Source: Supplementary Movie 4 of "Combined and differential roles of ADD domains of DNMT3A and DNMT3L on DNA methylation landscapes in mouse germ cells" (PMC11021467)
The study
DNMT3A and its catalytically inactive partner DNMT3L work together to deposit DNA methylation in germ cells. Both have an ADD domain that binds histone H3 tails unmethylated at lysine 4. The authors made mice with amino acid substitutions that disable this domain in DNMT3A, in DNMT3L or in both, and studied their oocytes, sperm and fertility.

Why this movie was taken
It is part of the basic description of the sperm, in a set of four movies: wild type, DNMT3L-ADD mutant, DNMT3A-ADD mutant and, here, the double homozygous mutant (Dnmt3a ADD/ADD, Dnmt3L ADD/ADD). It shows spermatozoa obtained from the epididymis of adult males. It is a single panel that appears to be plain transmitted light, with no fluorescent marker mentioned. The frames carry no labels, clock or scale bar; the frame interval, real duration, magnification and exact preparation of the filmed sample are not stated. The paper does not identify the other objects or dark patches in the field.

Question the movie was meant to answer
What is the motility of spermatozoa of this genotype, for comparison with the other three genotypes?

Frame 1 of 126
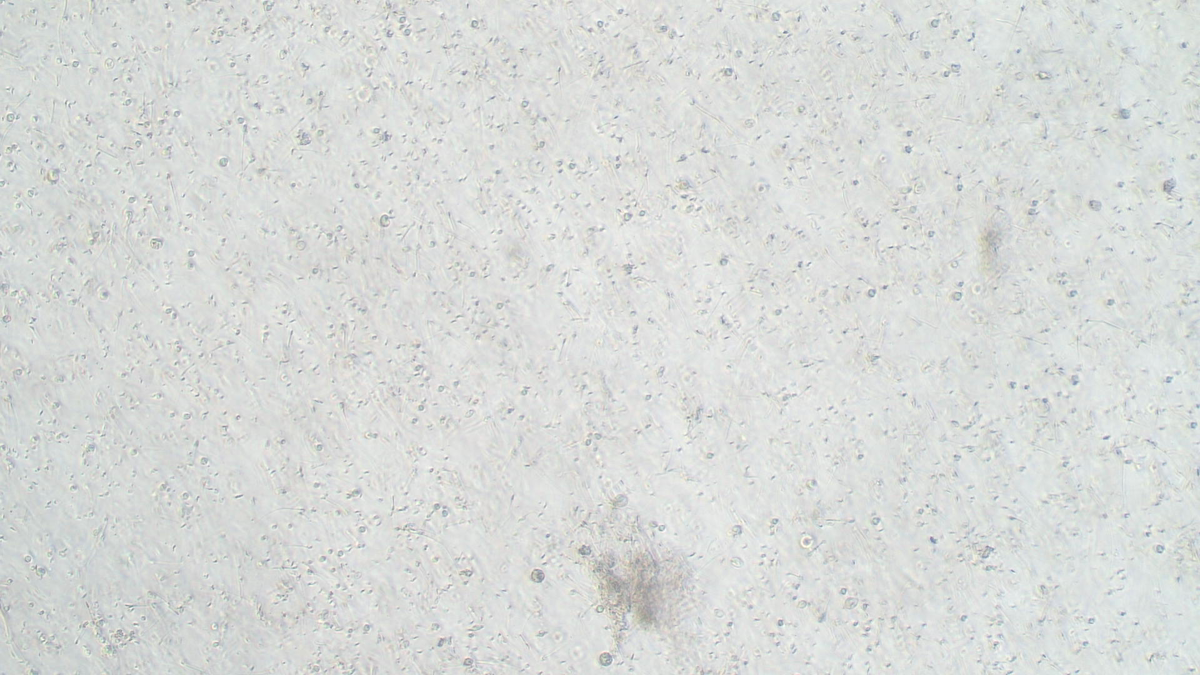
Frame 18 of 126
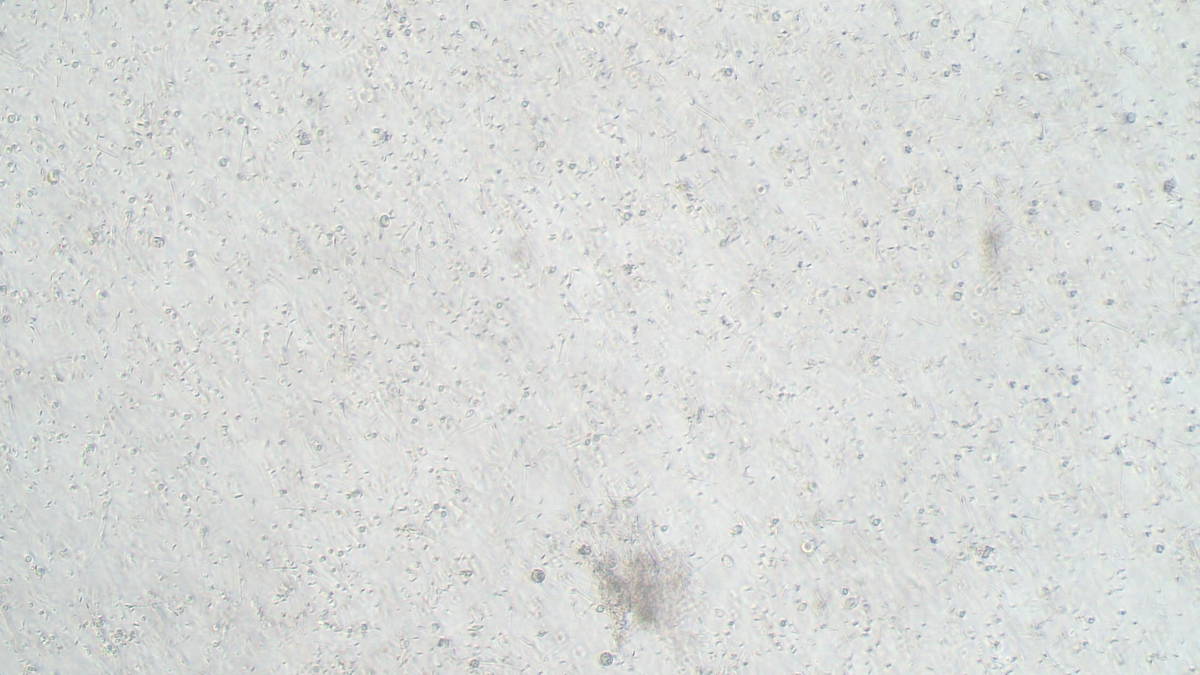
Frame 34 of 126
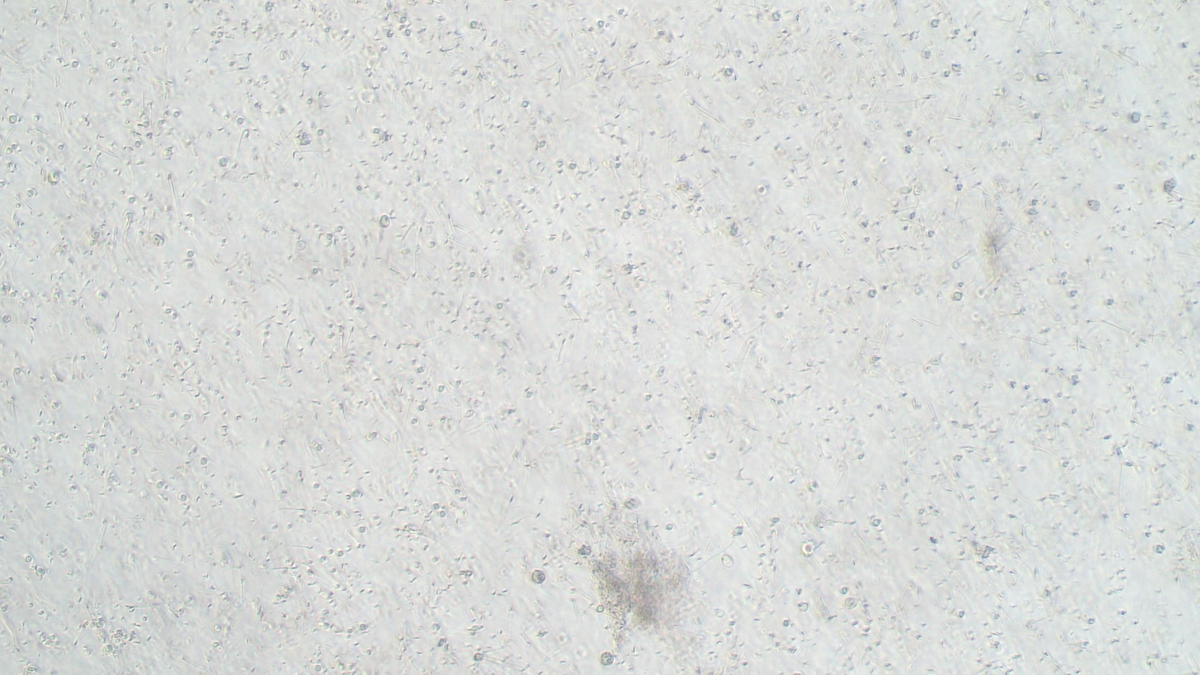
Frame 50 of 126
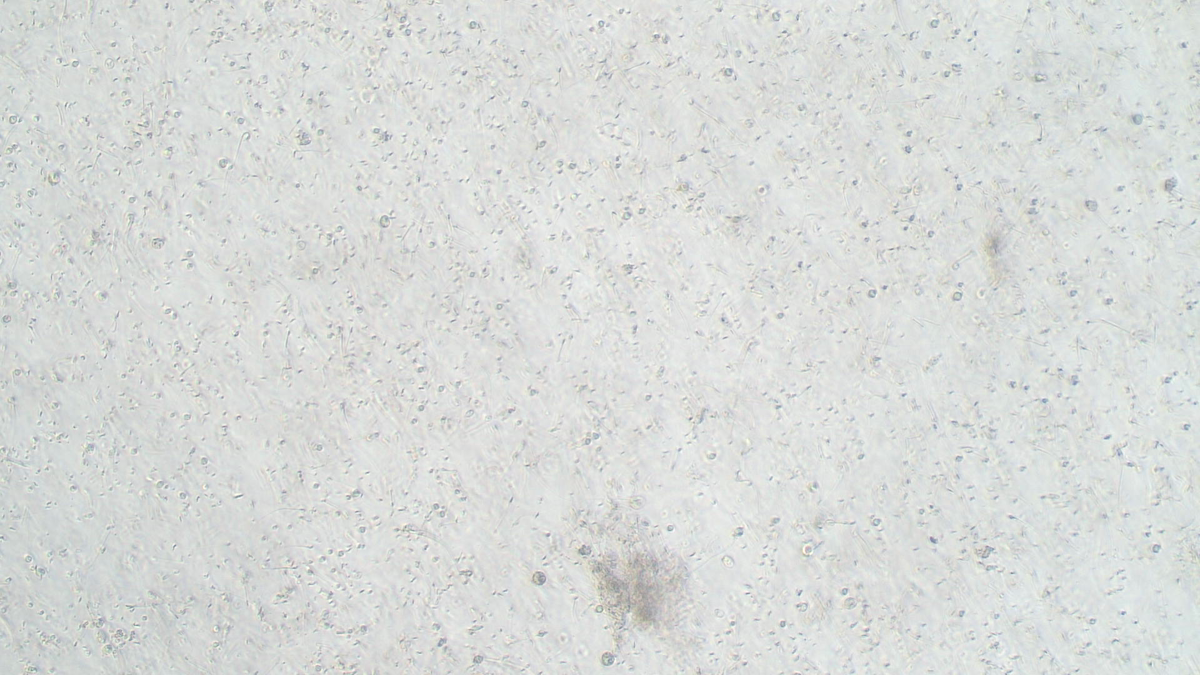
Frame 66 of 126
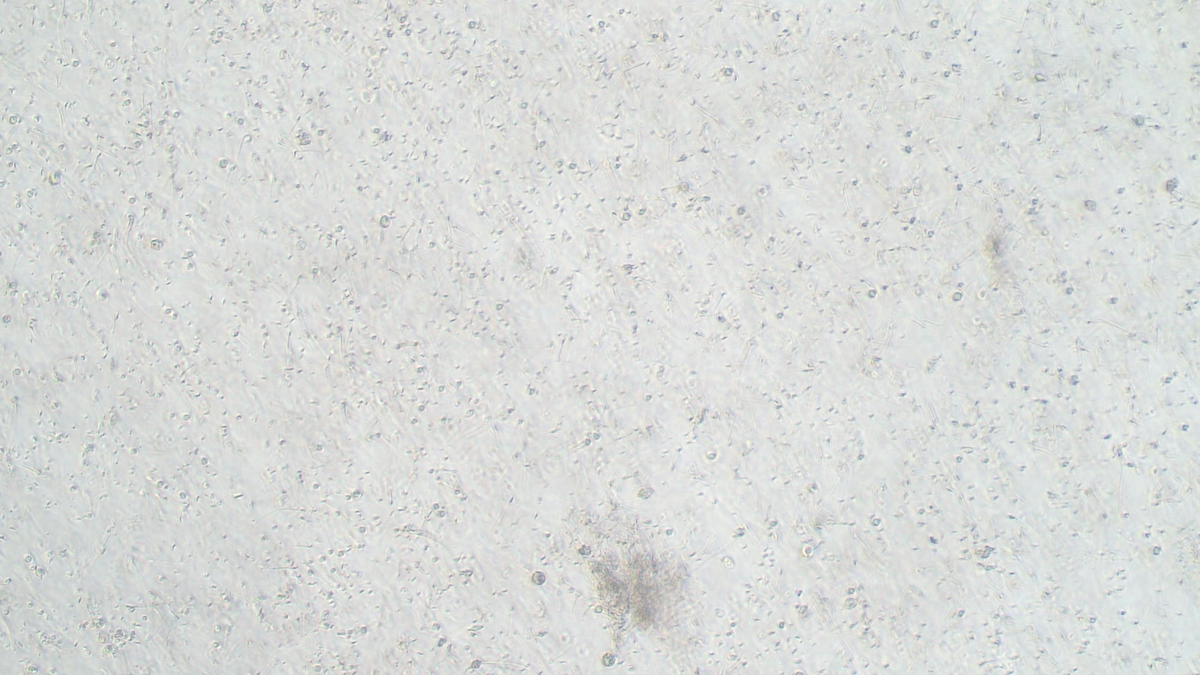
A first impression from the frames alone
Few double-mutant sperm swim, in contrast to all three companion genotypes. Seen here: nearly all sharp profiles hold their place while a few sperm keep directed paths to the end. My earlier comparison over five frames found about 96% of followed profiles in place here, against 16% in wild type, 11% in the DNMT3L-ADD mutant and 9% in the DNMT3A-ADD mutant. Inference: if this is biological, neither ADD domain alone is needed for motility but loss of both is damaging, a synthetic effect on sperm quality that would trace back to methylation in prospermatogonia. The few good swimmers would fit a variable defect that differs between germ-cell clones. One movie per genotype, different focus and density, and unknown time since collection are strong alternative explanations.

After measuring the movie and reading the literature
Double-mutant mouse sperm mostly fail to swim
In the single movie of sperm carrying both ADD-domain mutations, 361 of 400 followed in-focus cells stay in place while a few others swim, unlike the normal and single-mutant movies; the paper already reports this defect in words.

A true motile fraction cannot be measured from these movies: there is one per genotype, at different focus and density, without a viability dye. What can be counted is whether in-focus profiles stay in place. From frame 31 to 47, 361 of 400 did so in the double mutant, against 14 of 400 in wild type, 6 in the DNMT3L-ADD mutant and 5 in the DNMT3A-ADD mutant. Elongated profiles were as still as round ones (119 of 134 and 128 of 134), so round cells alone do not explain it. Drift and repeated frames do not either. A minority swims: directed tracks exceeded shuffled frame order in the first half (15 against 0, 0 and 2) and in the second (21 against 5, 1 and 2). Two were followed by eye over about 100 px.

Some measurements went the other way. Stillness falls to 76% over 32 frames, and 60 of 373 matched profiles had shifted, almost all individually. Strongly changing pixel area was larger in the double mutant, although its contrast is also higher. Most motion tracks there were local rather than directed (504 of 543), but motion beside still profiles was close to background (79 of 361 against 72 of 400 random points). A tracker run on all four movies failed its shuffle control in two of them, so I compare no swimmer counts.

The contrast between movies is probably exaggerated. Only the double mutant is focused on a settled layer. When I added that layer to the controls it was found if sharp (97-99%) but nearly lost if blurred and at half contrast (6-19%). Still cells out of focus in the controls cannot be excluded, and the filmed preparation is not stated.

A real defect is still the best reading, about 80% likely, mainly because of the paper. It reports severe impairment of motility and viability against all three genotypes, citing these movies. Four double-mutant males gave no live pups, single-mutant males were fertile, and testes were small. Supplementary Fig. 1 shows stills only. Fig. 4 shows sperm methylation falling from 83.8% to 50.4%, but no comparison of moving with still cells.

The first reader's observation holds for this movie, and the combined-loss inference is the paper's own. Methylation as cause, origin in prospermatogonia and clonal variation are untested. One opened paper urges caution: germline Dnmt3a/Dnmt3b knockout males sire similar numbers of offspring. New here are only the counts, so the interest is low.

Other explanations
1) Focal plane and density as the main cause: about 12% (as an exaggerating factor, about 80%). FOR: the double-mutant movie is focused on a settled layer, the others on dense moving sperm. Adding the double-mutant still layer to control movies: sharp, 97-99% scored still; blurred 3 px, 28-57%; blurred and at half contrast, 6-19%, so a defocused settled layer cannot be excluded. Coarse static texture exists in controls (6-24 px correlation at lag 32: 0.21, 0.42, 0.29 against 0.91), with shading and clumps contributing. AGAINST: does not explain infertility or the authors' judgement.
2) Preparation, sample age, sticking to the dish: about 8% as sole cause. FOR: filmed preparation not stated; Methods differ for the double mutant. AGAINST: directed swimmers are present to the last frames; no excess wriggling beside still profiles (79 of 361 against 72 of 400 random points), which argues weakly against cells stuck while beating.
3) Still objects mainly round cells or debris: a part, under 5% as sole cause. FOR: many round bodies and heads without a visible tail. AGAINST: elongated profiles equally still, 119 of 134; several still heads have tails.
4) Drift, repeated frames or matching noise: excluded as the cause of the gap.

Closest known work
PMC11021467 (source, opened): the same finding in words from the same movies; left as new are only my still-profile counts and a lower bound on swimmers. PMC10393158 (opened): DNMT3A-ADD homozygous males fertile (litter 7.1 against 6.6), in line with a motile single mutant; no motility passage seen. PMC2212652 (opened): Dnmt3L knockout, meiotic failure and germ-cell loss, same pathway, more severe. PMC11706963 (opened): germline Dnmt3a/Dnmt3b double knockout males sire similar numbers of offspring despite about 30% lighter testes, which speaks against a simple link from low sperm methylation to failure; timing and Cre completeness differ. PMC8276981 (opened; search for motility gave no match): reproductive decline with hypomethylated sperm, from the abstract only. The earlier DNMT3L-ADD mouse paper (source ref. 25) was not found in the open collection and not read.

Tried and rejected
Swimmer counts across four movies for a motile percentage: a short-window tracker failed its shuffle control (double mutant 17 real against 19 shuffled; wild type 113 against 84; DNMT3L-ADD 7 against 0; DNMT3A-ADD 5 against 0), so no cross-genotype swimmer numbers are used; it also found few directed tracks in the two single mutants, where density breaks linking. An earlier run returned nothing. Changing-pixel area went against the claim and is confounded by contrast. Phase-correlation shifts of hundreds of pixels in controls are decorrelation failures. Presence of clumps was used in my first draft as evidence against swim-up in controls; dropped as too weak. Searches for other hypomethylated-sperm mutants with poor motility gave no closer match.

